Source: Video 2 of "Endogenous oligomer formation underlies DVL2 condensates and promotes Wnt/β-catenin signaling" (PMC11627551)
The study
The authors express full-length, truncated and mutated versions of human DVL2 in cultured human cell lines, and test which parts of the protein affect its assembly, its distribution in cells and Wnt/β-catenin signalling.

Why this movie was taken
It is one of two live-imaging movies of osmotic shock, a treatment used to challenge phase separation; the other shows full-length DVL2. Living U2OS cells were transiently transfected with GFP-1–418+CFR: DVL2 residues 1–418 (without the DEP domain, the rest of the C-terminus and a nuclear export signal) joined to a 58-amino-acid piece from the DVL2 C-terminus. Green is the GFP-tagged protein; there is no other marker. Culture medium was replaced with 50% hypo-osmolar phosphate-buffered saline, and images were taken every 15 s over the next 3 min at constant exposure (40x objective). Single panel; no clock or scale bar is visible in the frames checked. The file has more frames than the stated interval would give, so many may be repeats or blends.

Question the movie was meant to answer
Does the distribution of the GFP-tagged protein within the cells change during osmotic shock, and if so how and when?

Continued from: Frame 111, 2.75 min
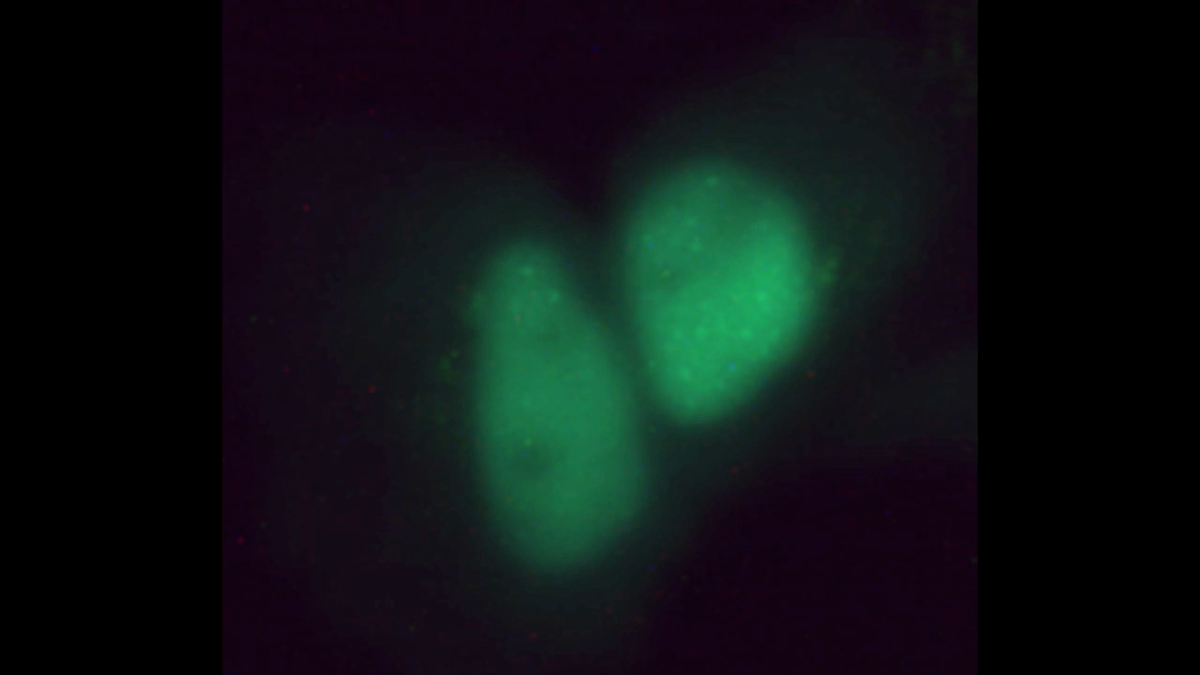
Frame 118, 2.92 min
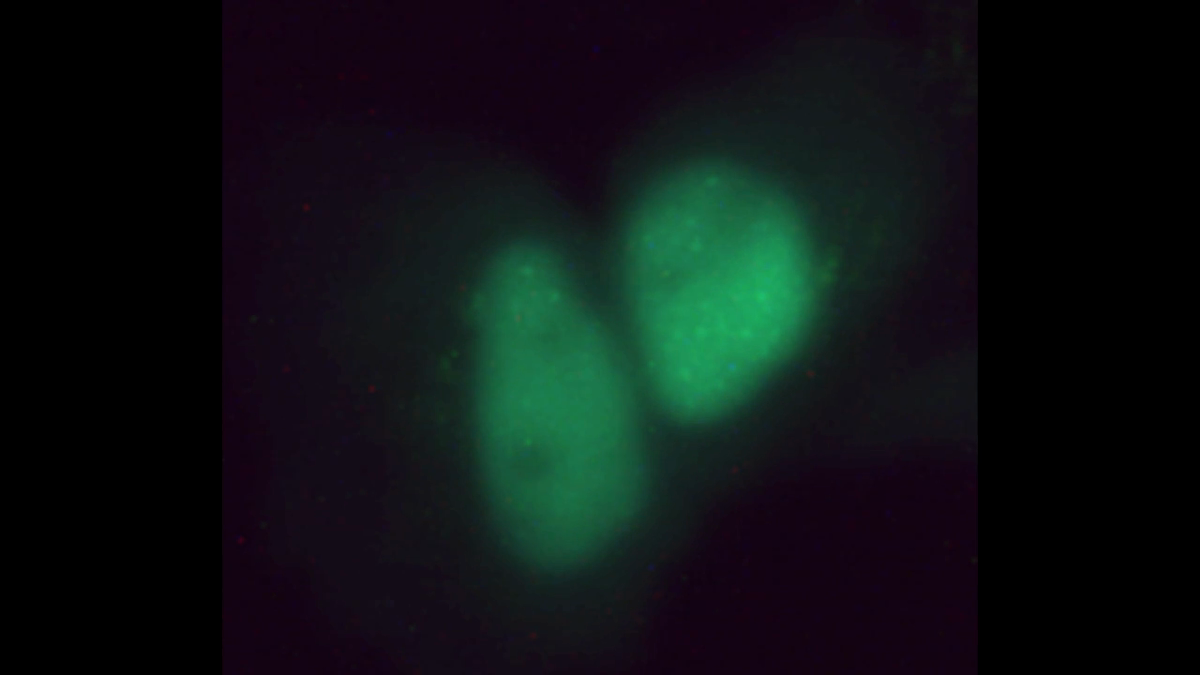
GFP-1–418+CFR shows no visible change over these 10 seconds: it stays dispersed in both nuclei, the few remaining dots and the two tip spots keep their places and brightness, and the probable nucleolus still excludes it, though faintly. The cytoplasm stays faint and neither nucleus changes size. This is probably the 2.75 min exposure held, so it cannot show whether the slow loss has ended. It does show that the weaker dots were not a passing blend.

Near the end of the planned 3 min, the condensates lost in the first step have not returned. A fast collapse followed by a slow fade fits weak, reversible contacts that failed when water entry diluted the nuclear contents, leaving at most a small, more tightly held fraction. The dilution itself remains inferred: both nuclear outlines contracted when the condensates collapsed, only the rounder one has since broadened appreciably, by about 7% in area, and softer edges may account for part of that. This movie also has no iso-osmolar control for medium exchange or focus drift.

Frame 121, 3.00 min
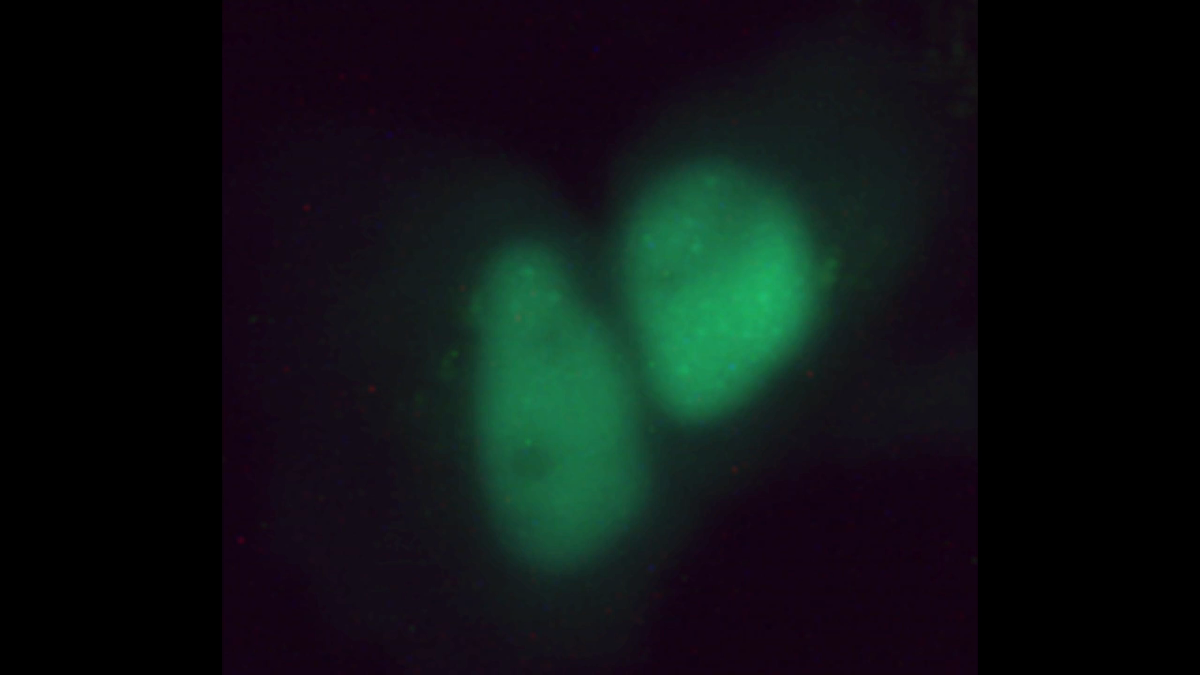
GFP-1–418+CFR loses more of its residual assemblies in this last exposure, so the slow dispersal had not ended during the hold at 2.92 min. In the rounder nucleus, several dots along the brighter band and the one at its blunt end sink into the pool, leaving only a handful distinct. The two tip spots in the longer nucleus also weaken, one clearly, without broadening, so blur is a poor explanation for them, though a small change in nuclear level could still hide some dots. The probable nucleolus is as faintly outlined as in the previous exposure. The pool dims by about 2–3%, consistent with some bleaching, but that is too little to explain the loss from the dots.

The more tightly held fraction I proposed therefore seems slow to disassemble rather than permanently stable, and a few of the fixed pinpoints that remain are probably detector noise. By the end of the planned 3 min, nearly all the protein is diffuse and still nuclear, with no re-formed condensates and no cytoplasmic gain. The rounder nucleus ends about 7% larger in outline than at its narrowest, roughly what it lost at first, while the longer one stays shorter than it began.

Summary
DVL2 relays Wnt signals by self-associating, in part through DIX-domain polymerisation known from other work (PMC4423210). GFP-1–418+CFR, which lacks a nuclear export signal, is concentrated in two ovals that are almost certainly nuclei, although there is no DNA marker. At first it is split between roughly 170 round, well-spaced condensates and a dimmer pool. In the next exposure, 15 s later, nearly all the condensates have gone and the pool has brightened. Water entry probably diluted the nuclear contents below what assembly needs, so most contacts must be weak and reversible. The pool is mottled at first and keeps smoothing. As it does, small specks stand out between 1.0 and 1.5 min, but they do not grow; they are probably residues, and their contrast falls in each exposure until 3.00 min. The protein stays nuclear. A probable nucleolus excludes it throughout, ever more faintly. Both nuclear outlines contract with the collapse, by about 5–8% in area; the rounder one later broadens again by about 7%, perhaps partly through softer edges, so dilution remains inferred.

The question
Yes. GFP-1–418+CFR changes from condensates to a mostly diffuse pool while remaining in the nuclei. The main change falls between the 0.00 and 0.25 min exposures, followed by slow loss of minor assemblies until 3.00 min, with no recovery. The 0.00 and 0.25 min frames show it best: the puncta are gone, the spaces between them are brighter, and the nucleolar edge is crisper, which argues against defocus. The movie answers whether and how clearly, and when to about 15 s. It only partly answers why: two cells, no iso-osmolar exchange control, unknown arrival time of the saline and no return to normal medium. In the companion movie, full-length DVL2 puncta, mostly cytoplasmic, also dissolve in hypo-osmolar saline, but over about 45–60 s. The slow tail here is probably real, because the two tip spots fade without broadening from 1.0 min and the specks fade far more than the pool, which dims by about 10%; a change in nuclear level could still contribute.

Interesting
1. The two spots that persist at the tip of the longer nucleus match the positions of its two brightest starting condensates. Larger condensates may leave slower-dissolving, more tightly bound cores. Fairly sure of the position, unsure of the cause: in the rounder nucleus, the residual specks could not be matched to starting condensates better than chance. Track single condensates with faster z-stacks, and compare FRAP by condensate size.

2. Just after dispersal the pool is mottled and the nuclei contract and look angular; both then become smoother, and the rounder one broadens again. Chromatin may be loosening as water enters, since hypotonic stress transiently decompacts it in other cells (PMC8535785), although early narrowing is the opposite of expected swelling. Low to moderate confidence, because focus changed. Image a histone marker and an inert nuclear fluorescent protein in 3D, with iso-osmolar exchange.

3. The dimmer nucleus starts with more condensates than the brighter one, packed about 40% more densely; they are dimmer but hardly narrower, near the limit of what this lens can resolve. Expression may set how much protein each condensate holds more than how many form, with chromatin limiting fusion and keeping them spaced. Low confidence from two nuclei. Count condensates across many cells at graded expression, and repeat after loosening chromatin with a deacetylase inhibitor.

